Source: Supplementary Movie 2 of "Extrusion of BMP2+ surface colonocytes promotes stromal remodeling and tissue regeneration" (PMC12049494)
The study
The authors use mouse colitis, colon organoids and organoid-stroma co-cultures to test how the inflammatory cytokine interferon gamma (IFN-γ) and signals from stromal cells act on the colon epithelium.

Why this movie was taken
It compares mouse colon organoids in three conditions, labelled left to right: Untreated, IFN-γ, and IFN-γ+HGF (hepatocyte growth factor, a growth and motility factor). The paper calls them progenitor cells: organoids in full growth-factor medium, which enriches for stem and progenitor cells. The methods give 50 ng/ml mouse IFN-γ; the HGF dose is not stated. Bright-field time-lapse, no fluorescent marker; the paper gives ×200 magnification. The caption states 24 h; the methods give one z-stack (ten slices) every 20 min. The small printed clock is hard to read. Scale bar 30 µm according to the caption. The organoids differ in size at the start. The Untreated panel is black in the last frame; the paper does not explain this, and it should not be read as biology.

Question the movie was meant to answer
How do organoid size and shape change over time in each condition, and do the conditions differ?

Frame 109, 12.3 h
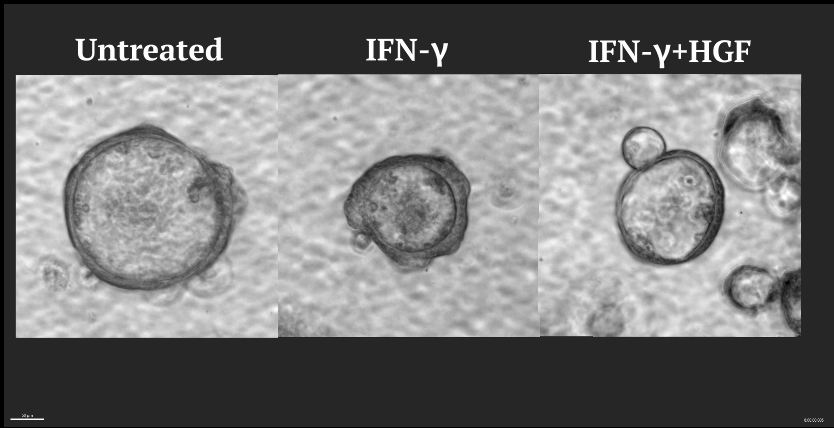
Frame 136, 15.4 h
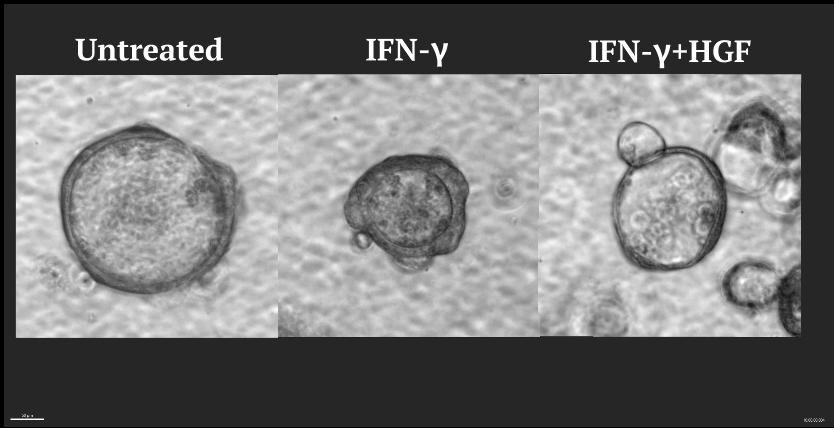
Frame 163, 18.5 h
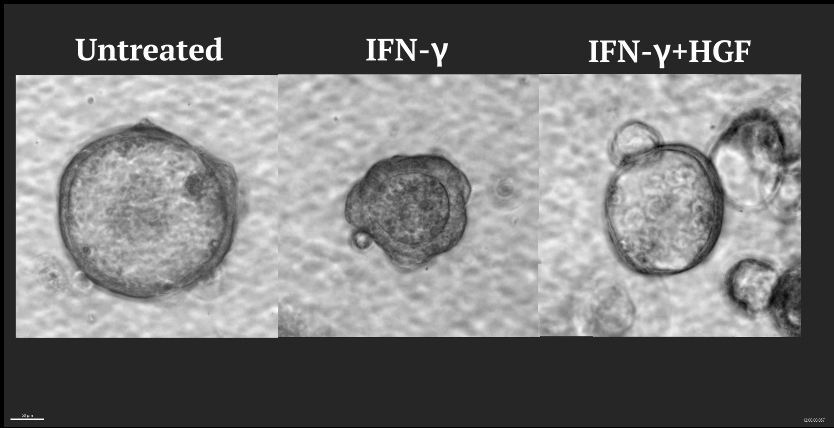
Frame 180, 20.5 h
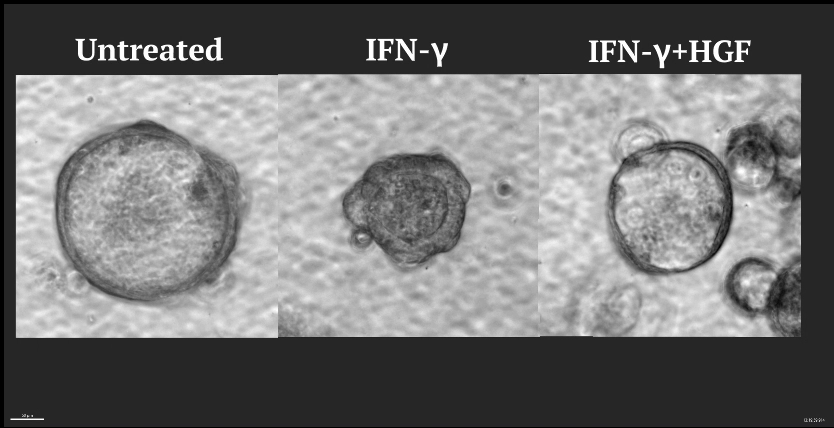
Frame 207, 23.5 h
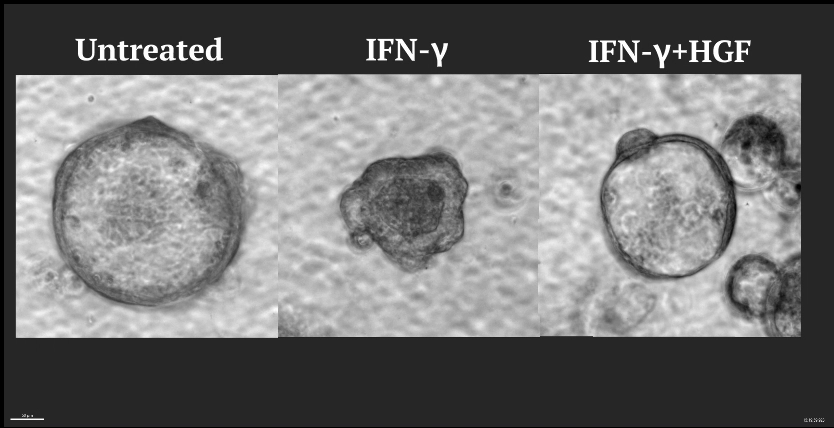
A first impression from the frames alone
Contact with a swelling neighbour appears to redirect expansion, and its collapse releases the stalled wall. From about 13 to 18.5 h the wall facing the capped neighbour hardly advances and may retreat slightly, while the opposite wall keeps moving out. After the neighbour deflates, the stalled wall jumps outward by a few micrometres and keeps advancing, while the opposite wall pauses until about 22.6 h. This alternation suggests two pressurised epithelia loading each other. Inference: part of the late widening is mechanical release and not an HGF effect, and each cyst can serve as a pressure gauge for the other.

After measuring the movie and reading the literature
Swelling neighbour shoves an organoid; collapse frees it
In one filmed case, a gut organoid shifted sideways by about a tenth of its radius while a neighbour swelled against it, and moved back almost completely when the neighbour collapsed, while its own growth slowed only modestly.

This is one event in one cyst pair. The tests that would settle its cause, puncturing a neighbour, measuring force, imaging contact in 3D, comparing isolated HGF-treated cysts, cannot be run on these movies. The one related check that could be run, gel recoil around a collapsing organoid in Movie 3, gave a median of 0 px over 76 patches.

The reader saw one wall of the IFN-γ+HGF cyst stall against a swelling neighbour, then leap outward when the neighbour collapsed. The pixels confirm this and show something simpler than redirected expansion: the whole cyst moves aside and back.

The movie has 47 real images. Before contact the walls advance almost equally, 0.75 and 0.91 px per image. During contact (images 29 to 37) the facing wall retreats at 0.62 px per image while the far wall speeds up to 1.30. Then the facing wall jumps 4.6 px in one image and 2.5 px two images later. The far wall recoils 2.9 px. The centroid, displaced 6.5 px, recovers 6.2 px in three images. A second tracker agrees, including where the neighbour does not overlap the wall. Distant gel shifts at most 0.4 px per image at the collapse.

One gel speck beside the neighbour moved away during swelling and back on collapse. A second does not fit a pure push: it crept toward the neighbour beforehand, then jumped toward it and stayed there. Visible deflation also precedes the cyst's jump by one image. So mechanical coupling is likely (about 75%), but whether the rebound is release of a push or a pull by collapsing gel is open.

The claim that late widening is mechanical release and not HGF is not supported. Radius growth is 0.75 px per image before contact, 0.57 during, 0.75 after; width returns to its earlier rate without catching up. One cyst cannot assign growth to HGF either; the paper's claim rests on Fig. 5a and other panels.

No touching neighbour collapses in Movies 1 or 3. The text and Figs. 5 and 6 do not discuss the event, though Fig. 6b shows the neighbour at two stages; Supplementary Figs. 6 and 7 were searched only as text.

Sudden osmotic collapse is known in pancreas organoids (PMC7903752), collisions and fusion in gut organoids (PMC6514079), near-linear Matrigel mechanics in PMC7612859. What is left is a single example of a neighbour's displacement and return, useful as a warning that wall position in crowded cultures is not growth. Times are uncertain: 47 images at 20 min give 15.3 h, not 24 h.

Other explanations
1. Pull on collapse: the deflating neighbour drags attached gel and cyst toward it. About 25% as the main cause of the rebound. For: the second speck moves only toward the neighbour and overshoots. Against: it does not explain the earlier retreat, and the cyst returns to, not beyond, its pre-contact position. Compatible with a push beforehand.
2. Field drift or stage jump: <5%. Distant gel moves <=0.4 px when the cyst moves 4.5 px.
3. Focus change or wall masked by the neighbour: <7%. Both walls move the same way, and the sector outside the overlap shows the jump.
4. Active migration of the cyst: about 5%. It would have to reverse by chance at the collapse.
5. Growth truly redirected: about 5%. It would not reverse within one image.

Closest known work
Nearest opened: PMC7903752 (passages): pancreas organoids inflate then suddenly collapse, modelled as osmotic pressure, shell rupture and deflation; touching organoids fuse. Same: sudden collapse of a small cyst. Left as new: displacement of a non-fusing neighbour and its return at the collapse, not in the passages read.
PMC6514079 (opened, passages): chicken intestinal organoids migrate, bump and fuse in Matrigel. Same: contact. Differs: active migration and fusion.
PMC7612859 (opened, passages): Matrigel responds predominantly linearly over a wide strain range. Bulk mechanics, no neighbouring organoids.
PMC12238380 (not opened, abstract): lumen fusion with and without hydrostatic pressure.
PMC8115695 (not opened, abstract): mammary branches plastically remodel collagen.

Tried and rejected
Untreated-organoid contour as jitter control: tracker switched contours (area jumps, one centroid step of 3.1 px), so there is no valid control cyst for jitter. First gel registration included panel edges or organoids; redone. Movie 3 recoil field: median 0 over 76 patches, not shown. Clock reading: too few pixels. Width rebound beyond the earlier rate: looked for, not found. Seven literature searches: no paper on neighbour collapse and rebound.

